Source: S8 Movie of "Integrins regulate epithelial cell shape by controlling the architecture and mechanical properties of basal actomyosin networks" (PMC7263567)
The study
The authors make mosaic Drosophila egg chambers in which some follicle cells lack the βPS integrin subunit (null allele of myospheroid, mys), and use live imaging, laser ablation and image quantification to ask what integrins do for basal actin networks and cell shape.

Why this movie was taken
It is one of the laser ablation experiments used to probe tension at cell boundaries. A pulsed UV laser (355 nm) cuts one bond between two neighbouring mys cells, on the basal side of a cultured stage 9 (S9) egg chamber; a companion movie shows a cut between two control cells. Single greyscale panel: Resille-GFP outlines the membranes of all follicle cells; a separate GFP marks control cells, so mys cells have darker interiors. The yellow arrow in the first frame presumably marks the targeted bond (not explained in the caption). Images every 0.8 s, continuing to about 15 s after the cut; no clock or scale bar is printed.

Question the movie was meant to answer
How do the cut bond and the vertices at its two ends behave after ablation between two mys cells?

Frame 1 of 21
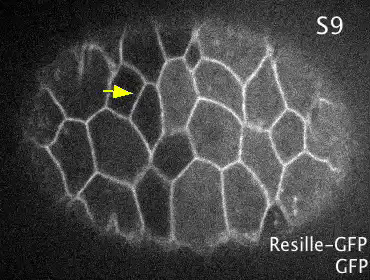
The follicular epithelium is a single layer of cells wrapped around the germline of the egg chamber, seen here on its basal side, which faces the basement membrane. From other work, βPS-containing integrins anchor each cell's basal actin bundles to that matrix. Myosin II pulls on the bundles, and from about stage 9 this contractility helps elongate the egg chamber. Membranes and cortical actomyosin also carry tension along cell–cell bonds, which meet at vertices where the pulls balance.

The movie tests that balance where integrin is missing. The mosaic is readable here: control cells have GFP-filled interiors, while the mys cells, mostly grouped on the arrow's side of the tissue, are dark inside. The arrow points to a bond between two dark cells, a small polygonal one and a narrow, tapering neighbour.

The Resille-GFP outline of this bond is continuous and nearly straight between its two vertices, so the tissue appears intact and uncut. Straightness fits a bond under tension but doesn't measure it. Cutting the bond should let its vertices spring apart if it was pulling on them. The initial recoil speed reflects tension relative to drag, and losing integrin could change both, since matrix attachment probably resists basal movement.

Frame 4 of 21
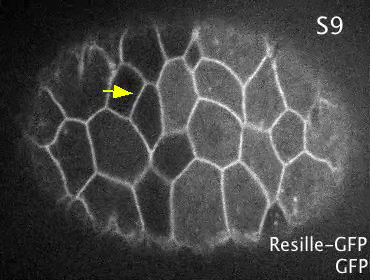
The epithelium stays at mechanical rest over these roughly 2.4 s, and the targeted bond between the two mys cells is still uncut. Its Resille-GFP outline remains unbroken and straight, and the vertices at its ends keep their positions relative to the surrounding cells. Neither the mutant nor the control cells visibly change shape.

Stillness doesn't mean the bond is slack: the pulls meeting at each vertex may be strong but balanced. In other work, basal myosin in follicle cells of this age rises and falls over minutes, so even active contraction would probably deform cells too little to see in this interval. This makes a useful baseline: a sudden separation of the two vertices within a frame or two could be attributed to the cut rather than to ongoing drift or contraction.

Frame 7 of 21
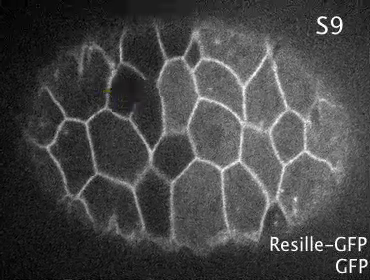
The laser has now hit the bond between the two mys cells: its Resille-GFP outline is intact in frame 5 and mostly gone in frame 6, one 0.8 s interval later, leaving a short stub at the vertex farther from the arrow. The loss extends beyond the target, taking signal from the opposite vertex and from the short membrane linking it to the neighbouring control cell. That cell's own border persists.

The vertex at the stub moves hardly at all in these first two frames. At the other end, the place where the lost membrane met the control cell's border appears to shift away from the cut by a few percent of the bond's length, which suggests that recoil has begun there, although the missing branch makes this reading rough. The outline around the two mys cells together may also have widened by about 4%. Surrounding cells keep their shapes.

Signal loss alone can't separate severing from bleaching; sustained movement of the vertices would. The smooth dark patch in the small mys cell is partly residue of the removed arrow and image compression, so it shouldn't be read as a hole.

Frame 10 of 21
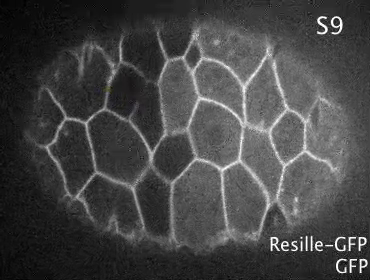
The two ends of the cut bond are now springing apart, slowly. Over about 2.4 s the vertex at the stub shifts away from the cut by roughly 3% of the bond's original length. At the other end, Resille-GFP again marks a faint junction and the short membrane joining it to the control cell. That junction now sits 5–6% of a bond length outside its starting place, so the membrane there was probably bleached or obscured rather than destroyed. Together the vertices are about 10% farther apart than before the cut.

The rest of the outline around the two mys cells moves outward as well, including the far corner of the small cell, and their combined basal surface is about 7% larger. Control cells several diameters away do not move at all, so this is release of local tension and not drift of the egg chamber.

The slow, decelerating motion is what tension working against drag would produce, probably from cytoplasm, cortex and remaining matrix contacts. In other work, a laser too weak to ablate bleaches the signal without rupturing the cytoskeleton (PMC10366990). Movement at both ends therefore favours a real mechanical cut here, and the middle of the bond stays dark.

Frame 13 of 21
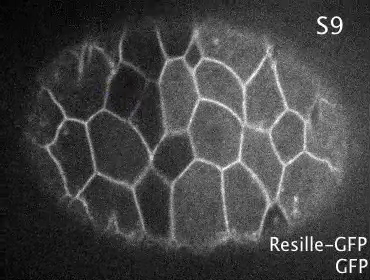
The vertices of the cut bond keep moving apart, so tension is still being released. By the end of this interval the stub's vertex lies about 5% of the original bond length outside its starting place and the opposite one about 9%, a separation roughly 14% wider than before the cut. The two mys cells expand together: their combined basal surface is now about 12% larger, as the borders they share with neighbours bow outward. The border of the large dark cell below the stub, angular where the bond had pulled on it, becomes a smoother arc.

Resille-GFP creeps back along the bond's path without restoring it. The stub has lengthened and holds roughly half to a third of its earlier signal, and the region next to the opposite vertex brightens a little, but the middle stays near a tenth. Unbleached marker diffusing in along the membrane could do this, as could early membrane repair.

A faint membrane outline does not argue against severing, because Resille-GFP does not show the actomyosin cortex. The recoil at both ends is the better evidence that the load-bearing link was cut, at least in part.

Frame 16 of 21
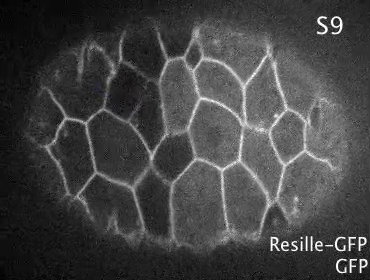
The mutant cells are nearing a new mechanical balance. Over about 2.4 s the two vertices separate only a little further, to 16–17% beyond their original spacing, with about 7% of a bond length of outward movement at the stub and 9–10% at the opposite end. The combined basal surface of the pair grows just as slowly, to about 13% above its starting size. Tissue farther off stays still, so the remaining creep is slow relaxation against drag and not drift.

The displacement fades with distance. The nearest corners of the adjoining control cell and the tapered end of the narrow cell have been pushed outward, while vertices one cell farther away have hardly moved.

Membrane recovery is uneven: Resille-GFP is clearest in the stub and near the opposite vertex, and remains very faint in between. A short, faint streak also appears beside the stub's vertex inside the narrow cell, possibly slack membrane or a fold.

Far away, a small bright spot appears on a control-cell border and persists. It is possibly a vesicle or membrane fold entering focus, and its distance makes a link to the cut unlikely.

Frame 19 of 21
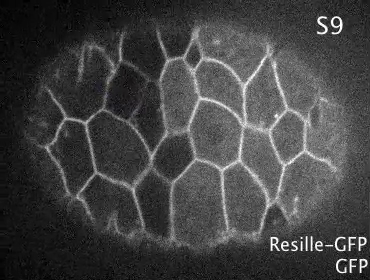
The recoil has levelled off, about 10 s after the laser hit. The two vertices stay about 17% farther apart than before the cut and no longer separate measurably, while the basal surface of the two mys cells edges up to about 15% above its starting size. No hole opens between them.

The released tension was taken up locally. The neighbouring control cell's near border and the large dark cell's upper border have been displaced outward by several percent of a bond length, yet both cells keep their basal area to within about 1%, and more distant cells have not moved. A plateau like this is expected once elastic pull from the surroundings balances what tension remains around the cut.

Resille-GFP doesn't clearly advance along the targeted bond: the stub keeps about half to a third of its original signal and the middle only about a tenth. The recoil therefore reports the mechanical cut better than the membrane marker does. Its size depends on drag and elasticity as well as tension, so it can't by itself show what losing integrin changes.

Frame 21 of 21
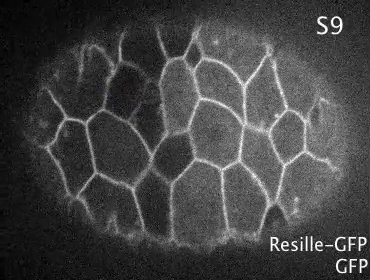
The epithelium ends the movie at its new balance. The vertices between the two mys cells are about 15–16% farther apart than before the cut and show no further outward motion, about 12 s after the laser hit at 0.8 s per frame. The basal surface of the pair stays about 15% enlarged, and neither cell collapses or opens a wound.

Both ends thus answer the movie's question, although the opposite vertex remains faint. It recoiled at least as far as the one at the stub. The companion cut between two control cells gives a scale: there the vertices separate by about 28% over the same number of frames, and are still creeping apart. This mys bond recoils less, which fits lower tension but could also reflect higher drag, an incomplete cut or bond orientation. One cut of each kind can't decide between them.

Far from the cut, the bright spot dims while staying on the control-cell border, as a vesicle or membrane fold drifting out of focus might.

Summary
Follicle cells form one epithelial layer whose basal bonds carry cortical tension, balanced at vertices. From other work, integrins tie basal actomyosin to the matrix, so losing them could change both tension and resistance to movement.

For the first five frames the mosaic tissue held still, with the targeted bond between two mys cells straight and continuous. In frame 6 (4.0 s) most of its Resille-GFP signal was gone, leaving a stub at one vertex. Both vertices then moved away from the cut, fastest up to about frame 13 (9.6 s), and levelled off from about frame 16 (12 s). The outline of both mys cells expanded with them, enlarging their combined basal surface by about 15%. Adjoining borders were pushed outward, but cells farther away did not move, so the released force was absorbed locally and tissue drift can't explain it.

Faint membrane signal reappeared along the bond's path but stayed dim, weakest in the middle. No wound opened.

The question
The cut bond loses most of its membrane signal at frame 6 and its two vertices separate by about 6% at frame 8, 10% at frame 10, 14% at frame 13 and 15–18% in frames 16–21. The vertex at the stub moves about 8% of a bond length and the opposite one, dark at first and faint later, about 7–10%. This is slow, damped release of tension.

In the companion control cut, the vertices separate by about 16% at frame 10 and 28% by frame 21. The mys bond therefore recoils less in this pair of movies, as lower bond tension relative to drag would predict. One cut of each kind is not proof: bond orientation, laser damage and cell geometry differ. For scale, in stage 8 cuts with the same kind of laser, only 18% of control bonds lengthened by more than 15% at 10 s (PMC4759631). Times use 0.8 s per frame; the control movie's printed clock counts 1 s per frame, so they could be a quarter longer.

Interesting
1. The whole basal outline of the two cut cells expands, not just the vertices. The cut may relax their basal surface, perhaps by damaging its actomyosin network as well as the bond. The control pair does the same, so this is not special to mys cells. The expansion is clear, its cause uncertain. Imaging tagged myosin while tracking cell area, with a cut aimed only at the basal network, would test this.

2. The mys and control pairs enlarge by almost the same fraction (about 15% and 16%), yet the mys vertices separate by only a little over half as much. Losing integrin might lower tension along the bond while leaving the surface's overall pull similar. Confidence is low, with one cut each. Many orientation-matched cuts, comparing initial recoil speed and area change separately, would test it.

3. A very short bond near the narrow cell's tapered end almost brings four cells together, and persists throughout. The recoil pushes its near end slightly toward the far one, so a local release of tension can move a junction toward neighbour exchange. The shift is small and its meaning speculative. Imaging for an hour after such cuts, with exchange rates compared between mys and control regions, would test it.

